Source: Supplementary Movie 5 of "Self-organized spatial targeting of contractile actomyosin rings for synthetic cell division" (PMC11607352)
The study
The authors enclose purified proteins in giant unilamellar vesicles (GUVs), cell-free lipid containers, as a step towards synthetic cell division. They combine actomyosin bundles with the E. coli MinDE system, in which MinD and MinE use ATP to bind and leave membranes, and ask how the two systems and the membrane affect one another.

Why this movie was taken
It follows one single-phase vesicle containing a web of soft actomyosin bundles linked to the inner membrane by biotin-neutravidin. Contents: 2.4 µM actin, 0.6 µM fascin (bundler), 0.05 µM myosin II, 50 g/L Ficoll70 (crowder), 3 µM MinD, 3 µM MinE, 5 mM ATP; inside and outside osmolarity matched. Panels, left to right: EGFP-MinD (green), ATTO647-actin (magenta), merge, brightfield. Neighbouring vesicles are partly in view. Confocal time-lapse; the fluorescence panels look like projections, but this is not stated for the movie. Printed clock hh:mm:ss, 0 to about 8 min 50 s, 38 frames (about 14 s apart if evenly spaced). Scale bar 10 µm.

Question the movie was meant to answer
How do the MinD signal, the actin bundles and the vesicle outline behave over time, and is there any relation in space between them?

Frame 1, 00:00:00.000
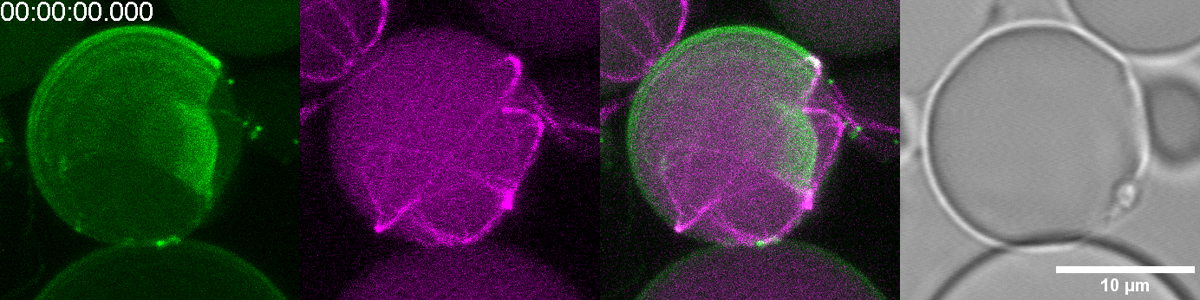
This vesicle is a lipid container holding two ATP-fuelled protein systems that share one membrane. In earlier work, ATP-bound MinD dimerises and inserts into membrane cooperatively, then MinE triggers hydrolysis and releases it; repeated cycles give waves or oscillations. Fascin ties actin filaments into bundles, myosin II can pull on them, and biotin-neutravidin holds them to the inner leaflet. MinDE can also push other membrane-bound molecules sideways, and its binding can alter membrane shape. The experiment therefore asks whether MinD cycling moves the anchored bundles or deforms the vesicle, and whether bundles in turn shape the MinD pattern.

At time zero MinD is already unevenly bound: it is dense along the membrane of one side and in a separate patch on the opposite side, while the membrane toward the lower neighbour is depleted. Actin forms a sparse web, with a long bundle spanning the vesicle and curved bundles concentrated on the side with the patch. The MinD-rich rim ends near a bright bundle tip, and the patch sits just inside a bowed bundle, so the bundles may follow membrane folds or limit MinD's spread. The outline is mostly round but flattened on the bundle-rich side, perhaps by bundle tension or stiffness. One frame cannot show cause or motion.

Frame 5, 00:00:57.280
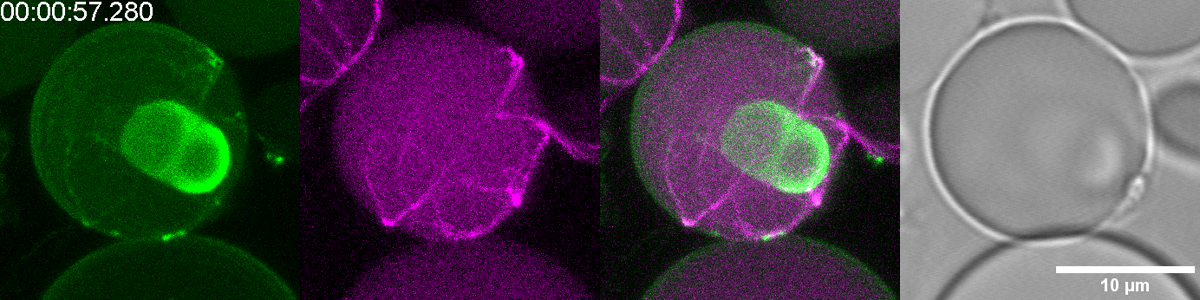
MinD is redistributing within the vesicle: it comes off the broad far-side membrane while accumulating in the patch beside the bundles. The rim fades steadily over the minute, leaving only MinD near the bundle tip and a faint line along that bundle, as the patch spreads toward the vesicle centre and brightens. The likely route is MinE-triggered release into the lumen followed by cooperative rebinding, though no full cycle has been seen yet.

The patch's boundary sharpens, and its lower edge runs close to a bundle, which strengthens the idea that bundles, or membrane folds along them, confine MinD. From about 0:43 a crease divides the patch, and by 0:57 MinD outlines two joined rounded lobes: a small, bright outer one with a darker centre, and a dimmer inner one reaching toward the vesicle centre. A lens-like bright spot appears at the outer lobe in brightfield. The membrane is therefore probably bulging out in bleb-like domes between bundles, partly out of the image plane, while the equatorial outline changes little. The main bundle junctions barely move, so large-scale myosin contraction is not evident. MinD could drive the bulges or gather on already curved membrane.

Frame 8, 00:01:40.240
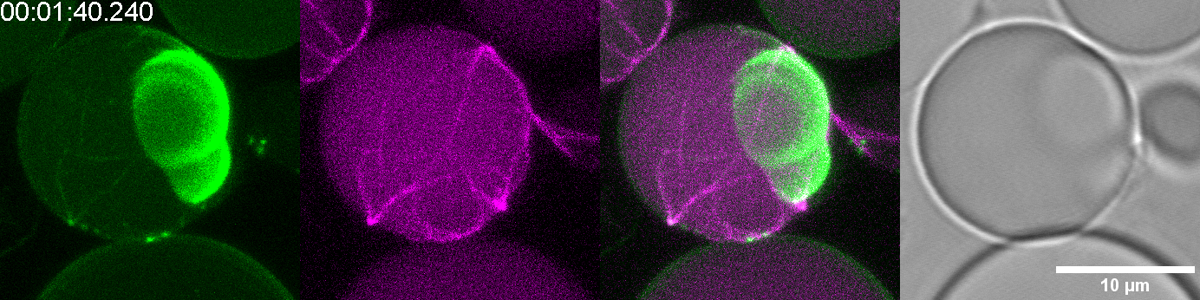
MinD is concentrating further on the two joined membrane bulges, and the inner one becomes the upper lobe and takes over. The upper lobe grows gradually at first, then jumps between about 1:11 and 1:26 to reach the upper bundle tip, while its rim becomes very bright. The lower lobe ends up smaller, and the rest of the membrane stays depleted. The lens-like spot in brightfield gives way to a broad curved outline at the upper lobe, so this is probably real membrane deformation, perhaps with volume or membrane passing between connected lobes.

Actin moves too: the bundle that bent inward from the upper tip swings outward to line the vesicle edge as the lobe enlarges, while the lower anchor points hold. The bulging membrane probably carries this bundle, although myosin could contribute. A notch near the bundle early on fits local restraint, but MinD later overlaps another bundle in projection, so bundles are not strict barriers.

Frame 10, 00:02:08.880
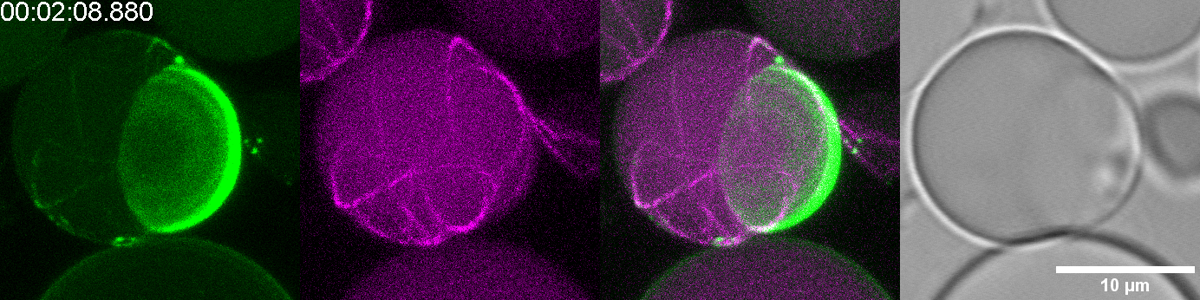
The two MinD-coated lobes become one dome within the first 14 seconds, losing the notch and crease between them. The restraint separating them has therefore given way, and the bright actin focus at the base of the lower lobe loosens at the same time. A slipping or spreading anchor is one explanation, with the membrane relaxing into a single, lower-bending bulge.

MinD then concentrates along the outer edge while the dome's face dims. That rim lies outside the nearest actin bundles, and the formerly uneven brightfield outline there becomes smoothly rounded. This supports a bleb-like bulge of membrane past the web.

The lower anchor points no longer hold: in the second half, the upper tip, lower junctions and MinD spots at the neighbour contact all shift 2 µm or so away from the dome, while the far outline hardly moves. MinD-driven membrane expansion could be displacing the web, but vesicle rotation would look similar. The upper part of MinD's inner border now follows a bundle.

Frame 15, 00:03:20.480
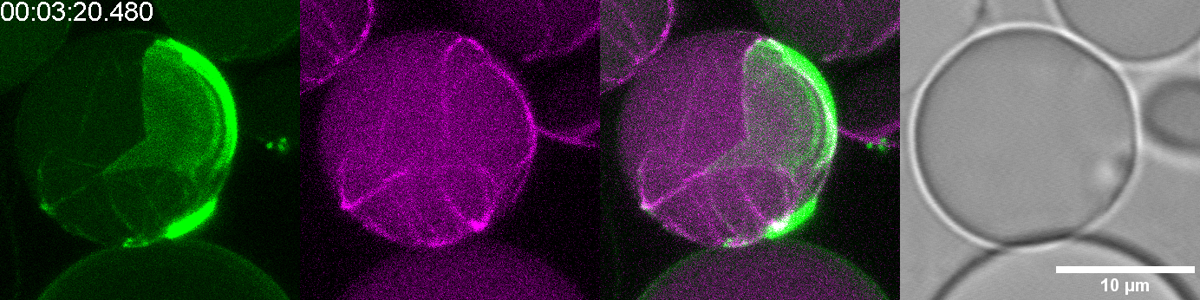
MinD comes off the dome and rebinds in a different pattern, the clearest release-and-rebinding seen so far. Rim and face both dim until about 2:37, presumably through MinE-triggered hydrolysis. By 2:51 MinD extends up to the upper bundle tip, and a dense cap has formed beside the lower actin junction; the cap is at first continuous with the bands along the edge, and a gap opens between them by 3:20. The dome's rounded inner border is replaced by an angular one.

The new upper border follows the long bundle, while the loop-shaped area among the lower bundles stays MinD-poor. This strengthens the idea that bundles, or membrane creases along them, steer MinD binding.

The web recovers only in part. The lower junction moves back roughly 1-1.5 µm relative to the vesicle, starting while the dome is still bulging, and the side bundle comes to lie along the membrane as the bulge recedes and the brightfield outline becomes rounder. The upper tip and far-side junction show no comparable return, so this looks like local relaxation near the former dome rather than back-rotation of the whole vesicle. Low MinD alone does not flatten the membrane at once, since the bulge persists at 2:37. MinD bands parallel to the edge may mark remaining folds.

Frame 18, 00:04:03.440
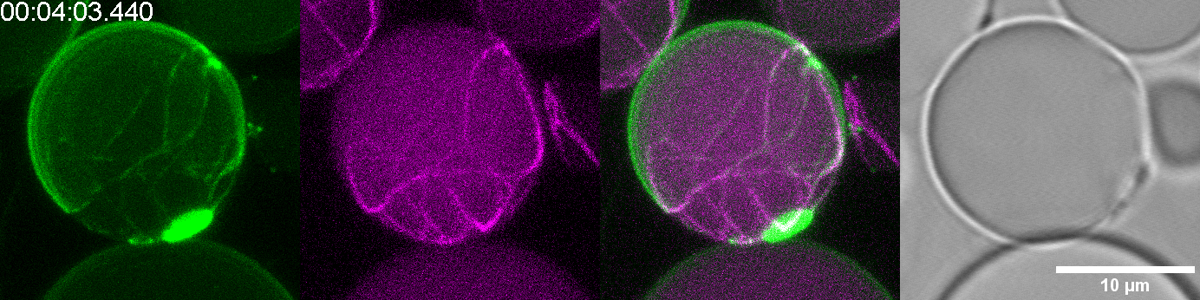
MinD switches sides, giving a distribution much like that at time zero. From 3:20 to 3:49 it leaves the bundle-rich side gradually: the rim thins, its parallel bands disappear, and the shrinking patch stays bordered by the long bundle. By 4:03 it has rebound along the far membrane, and the rim ends at the lower bundle tip on that side. This is consistent with MinE-driven release and cooperative rebinding. The cap beside the lower junction persists, so it does not follow this switch, perhaps because it is a partly separated bleb. A second, smaller MinD-bright bead is left just below the upper bundle tip.

As MinD leaves, the bundle-side membrane flattens into an angular outline, with the side bundle drawn nearly straight and a crease beside the cap. Bundle tension or stiffness probably reshapes membrane no longer held outward by MinD.

The upper tip and far-side junction shift about 1.5 µm relative to the vesicle in the last 14 seconds, both away from the newly MinD-coated membrane; the junction beside the cap moves less. The two move in opposite senses around the outline, so in-plane rotation cannot explain them. This supports MinD-linked web displacement, though rolling of the vesicle remains possible.

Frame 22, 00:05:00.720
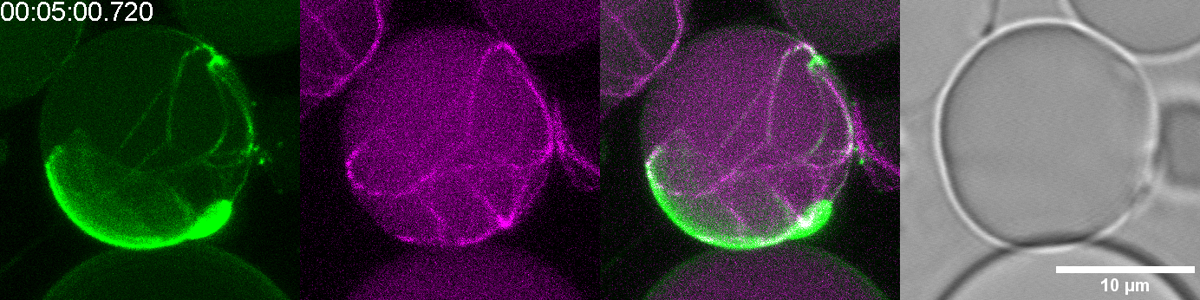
MinD leaves the far membrane and rebinds in the region among the lower bundles, which it had mostly avoided, so it is not just alternating between two sides. The far rim first stretches toward the lower contact at 4:17, then largely fades by 4:32, consistent with MinE-driven release; a weak patch appears at 4:46, then brightens sharply and spreads into a broad crescent by 5:00, as expected for cooperative binding.

The web moves with these changes. The far-side bundle tip creeps 2-3 µm toward the lower contact, sitting at the rim's front as the rim lengthens at 4:17, and then lies about 6 µm back up the far side once the crescent has spread, again at the crescent's front. The upper tip and the junction beside the cap move only about 1 µm, which argues against whole-vesicle rotation. MinD probably pushes the bundle ahead of its spreading edge, although bundle recoil or myosin could contribute.

The crescent ends at that tip but spans bundles within it, so bundles may mark its edge without being strict barriers. The membrane under the crescent begins to bow outward by about half a micrometre, while the bundle-side outline rounds up and its crease fades. The cap and the bead below the upper tip both persist.

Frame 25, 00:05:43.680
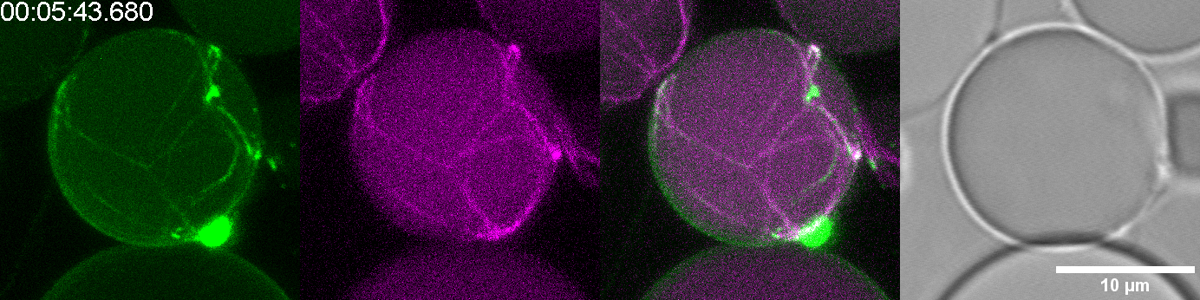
MinD expands the crescent until the bundles frame it, then leaves that membrane. By 5:15 the rim has spread further up the far side, and the crescent's inner border, ragged before, straightens along the bundles running from the far-side tip through the central junction toward the cap. The MinD-covered membrane now bulges visibly: the brightfield outline bows about 1.5 µm beyond the vesicle's circle, with a notch at the bundle tip and a faint line running inward from it, so bundles probably hold a crease at the bulge's edge.

The tip moves about 2-3 µm up the membrane by 5:15 and about 4 µm further by 5:29, staying level with the front of the MinD rim, which climbs the same distance. Over that second step the crescent's face dims and the bulge and notch disappear, although the rim is still long. By 5:43 most MinD is gone, consistent with MinE-driven release, and the outline is rounder. The web nevertheless keeps its new shape, so displacement does not reverse at once, weakening simple elastic recoil; anchors may have slipped. The inward shift of the side bundle and upper bead at 5:15 leaves some rotation possible.

Faint MinD stays along the bundles, perhaps on folds beside them, and the cap stays bright, now a rounded bead projecting outside the outline, probably a nearly separate bleb.

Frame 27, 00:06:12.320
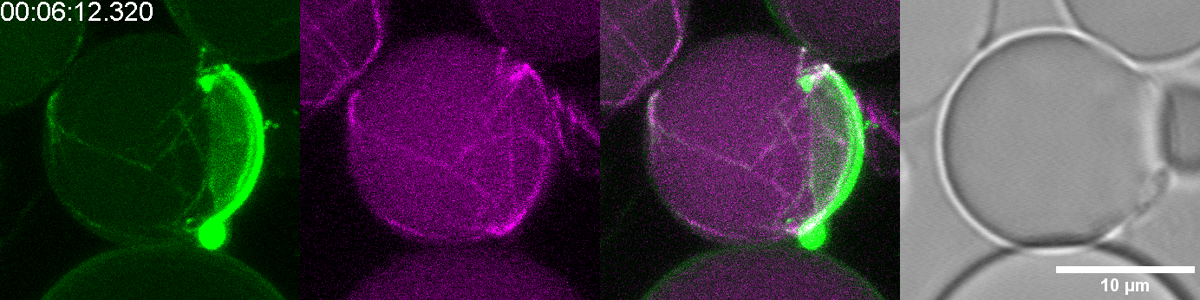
MinD rebinds the bundle-side membrane in a rapid burst, returning to the region of the earlier dome. By 5:58 it fills the area between the persistent cap and the side bundle, ending abruptly along that bundle up to its bright focus at the vesicle edge. By 6:12 MinD has passed this limit and reaches the upper tip. The bundle, or a crease along it, therefore probably delayed spreading rather than blocking it. The inner border stays sharp and follows a bundle, now nearly straight.

The web rearranges as MinD advances: the edge focus moves about 1.5 µm toward the upper tip by 5:58, then is lost as actin brightens at that tip and lines the MinD-coated membrane. MinD may have pushed or released this attachment, though myosin pulling could contribute. The central junction barely moves, which argues against simple rotation.

MinD forms a smooth outward arc with a parallel inner band, while the brightfield edge becomes angular and blurred with small bleb-like shapes, suggesting a bulge or fold partly outside that focal plane.

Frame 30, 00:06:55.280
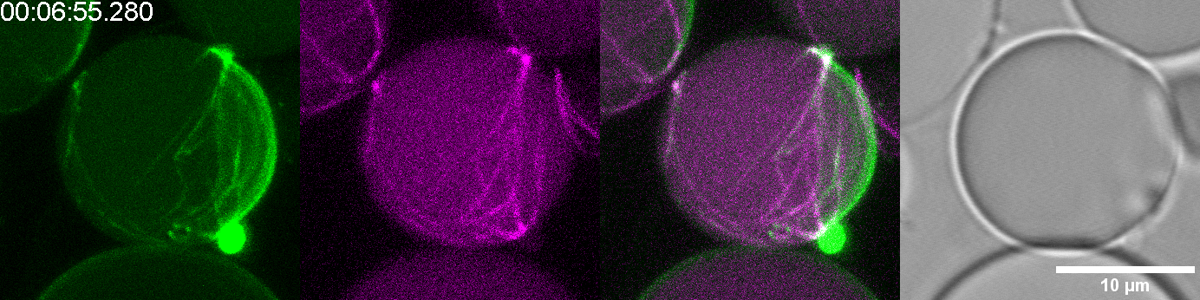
MinD now appears to clear actin from the membrane it occupies, then leaves that membrane itself. By 6:26 the side bundle that lined the MinD-coated edge has moved inward about 1.5 µm, joining a nearly straight bundle between the upper tip and the junction beside the cap, while the bead below the upper tip merges with the anchor there. MinD fills the crescent outside the bundles, and the brightfield edge becomes smoother and rounder. MinD probably pushed the anchored bundles aside as it bound, although myosin tension could also straighten a bundle held at both ends.

The web deforms beyond this side: the far-side bundle sags toward the lower contact and the former central junction is lost, while the far tip and cap mostly follow the vesicle's slight drift. Simple in-plane rotation therefore fits poorly.

MinD dims modestly by 6:40 and strongly by 6:55, consistent with MinE-driven release. The bundles then splay and faint actin re-enters the crescent, suggesting partial relaxation as MinD declines. The remaining MinD streaks partly follow these bundles, perhaps along membrane folds, while the cap stays bright.

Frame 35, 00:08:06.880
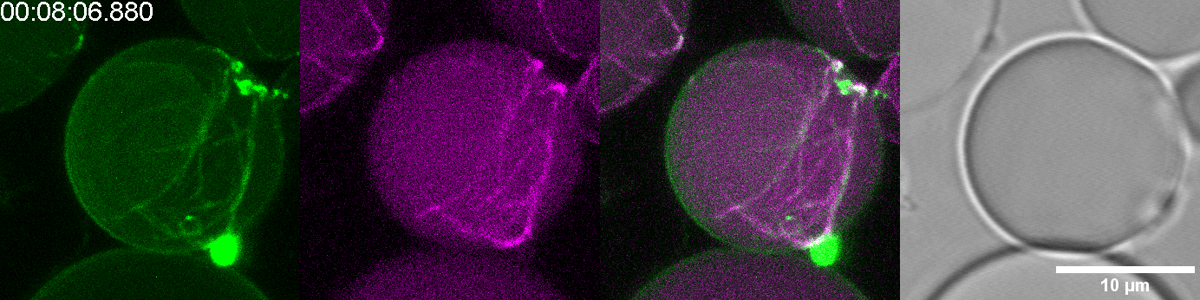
MinD switches back to the far membrane, and the actin web is swept almost entirely toward the bundle-rich side. By 7:09 MinD has nearly left the bundle side, with little rim left anywhere. By 7:23 it has rebound quickly as a long arc along the far edge, continuing past the lower contact to the cap. The arc then fades more slowly to a thin rim by 8:06, consistent with MinE-driven release. Some MinD stays on membrane, however: from 7:52 a weak, broad sheet builds up over the far-side face as far as the long bundle, while the area between the gathered bundles stays dimmer.

The far-side bundle peels inward as MinD binds beside it, lies several micrometres from the edge by 7:38, and then joins the long bundles. This repeats the displacement away from newly bound MinD, now across a larger distance; the cap shifts little, so simple in-plane rotation explains it poorly. The bundle keeps moving as the rim dims, so myosin, bundle recoil or the spreading sheet may contribute.

The upper anchor splits into two actin foci, and the MinD-bright material that had merged there separates again into beads, perhaps small blebs. Faint MinD still traces bundles, while the main outline stays round.

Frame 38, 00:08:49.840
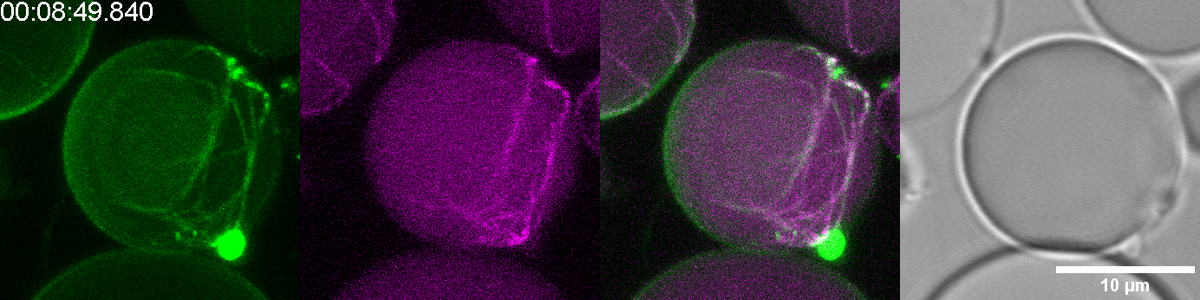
MinD now occupies the far-side membrane as a weak, broad sheet instead of a dense domain. Its signal over the far-side face rises a little more to 8:21 and then holds, while the far rim stays thin. The sheet ends sharply at the long bundle and at bundles below it, and the area among the gathered bundles remains MinD-poor, so bundles or creases along them still set the edge of binding. The cap stays bright and does not follow these changes. In the upper-left neighbour, MinD coats the membrane abruptly between 8:35 and 8:49, as expected if each vesicle runs its own MinDE cycle.

The actin web stays gathered on one side without a dense MinD domain beside it. The weak sheet might still oppose its return, or slipped anchors or bundle entanglement could keep it there. Most bundles barely move, but the outer upper focus opens by 8:21 into a hook that follows the membrane and then turns toward the cap, probably a bent bundle relaxing against its anchors.

MinD traces the bundles and the hook more strongly than in the first minutes, although the bundles' actin signal is no stronger, and the upper bundle-side outline becomes smoother. Over the movie, MinD binding and web displacement repeatedly coincide, but causation remains an inference without a MinDE-free control.

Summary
The vesicle couples two ATP-consuming systems through one membrane. From earlier work, MinD binds cooperatively and MinE releases it; fascin bundles actin, myosin II can pull on it, and biotin-neutravidin anchors it. MinD began on the far membrane and in a bundle-side patch (0:00). The patch became two lobes by 0:57, which merged into one bright dome between 1:40 and 1:54. MinD then left the dome, rebound the bundle side in an angular pattern (2:51 to 3:49), returned to the far membrane (4:03), formed a crescent among the lower bundles (5:00), filled the bundle side (6:12) and rebound along the far arc (7:23). That arc gave way to a weak, broad MinD sheet over the far-side face, which lasted to 8:49. This sequence is recurrent but irregular, probably because bundles and membrane folds bias where MinD binds and spreads. The web shifted repeatedly as MinD rebound, recovered only locally after the dome collapsed, and finally gathered on one side. The outline alternately bulged, flattened and rounded, but the vesicle did not divide.

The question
The movie answers partly. MinD repeatedly leaves and rebinds; the web deforms and moves; the outline changes on the bundle side, and also over the lower far side at 5:15, where it bows out about 1.5 µm. The spatial relation is clear: MinD domains often end at bundles or their tips (2:51, 5:15, 5:58, 8:21), and between 4:03 and 5:29 the far-side bundle tip stays level with the front of the MinD rim whenever that rim advances. Bundles usually move away from newly coated membrane (4:03, 6:26, 7:23 to 7:38). Bundles are not strict barriers, since MinD crosses or overlaps some in projection. Bulging coincides with MinD at 2:08 and 5:15, yet the outline stays round under the 7:23 arc, so binding alone does not predict shape. Earlier work shows that MinDE waves transport lipid-anchored streptavidin (PMC6158289) and reversibly deform membranes (PMC7986748), so both effects are plausible here. Causation remains open: myosin, bundle recoil and rolling of the vesicle could contribute, and there is no MinDE-free or myosin-free control here.

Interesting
First, a MinD-bright cap beside the lower junction forms by 2:51, becomes a bead about 2 µm wide projecting outside the outline, and stays bright through later cycles; bundle actin is concentrated at its base. A smaller bead near the upper tip persists from 4:03, merging with the anchor for a time. Another blebbing vesicle of the study (Supplementary Movie 6) also keeps a round MinD-bright body for over ten minutes. These may be nearly separate blebs that trap MinD or exclude MinE. That they persist is certain; the mechanism is a guess. Labelled MinE, a membrane dye and photobleaching of the bead would test composition and exchange.

Second, MinD traces bundles even where the surrounding membrane is MinD-poor, and more strongly late (8:49) than in the first minutes. Fixed bleed-through from actin is unlikely, because equally bright bundles show almost no MinD early on, here and in the upper-left neighbour. The signal could mark membrane folds along bundles or weak association with actin. Folds seem likelier, with moderate confidence. A membrane dye and binding assays with MinD and bundles would separate these.

Third, the web is still gathered on one side at 8:49, after the dense MinD arc has gone. Anchors may slip under repeated pushing, so displacement accumulates like a ratchet; bundles may entangle; or the remaining weak MinD sheet may hold them there. Confidence is low from one vesicle. Tracking labelled neutravidin in three dimensions, with and without myosin or MinE, would test it.

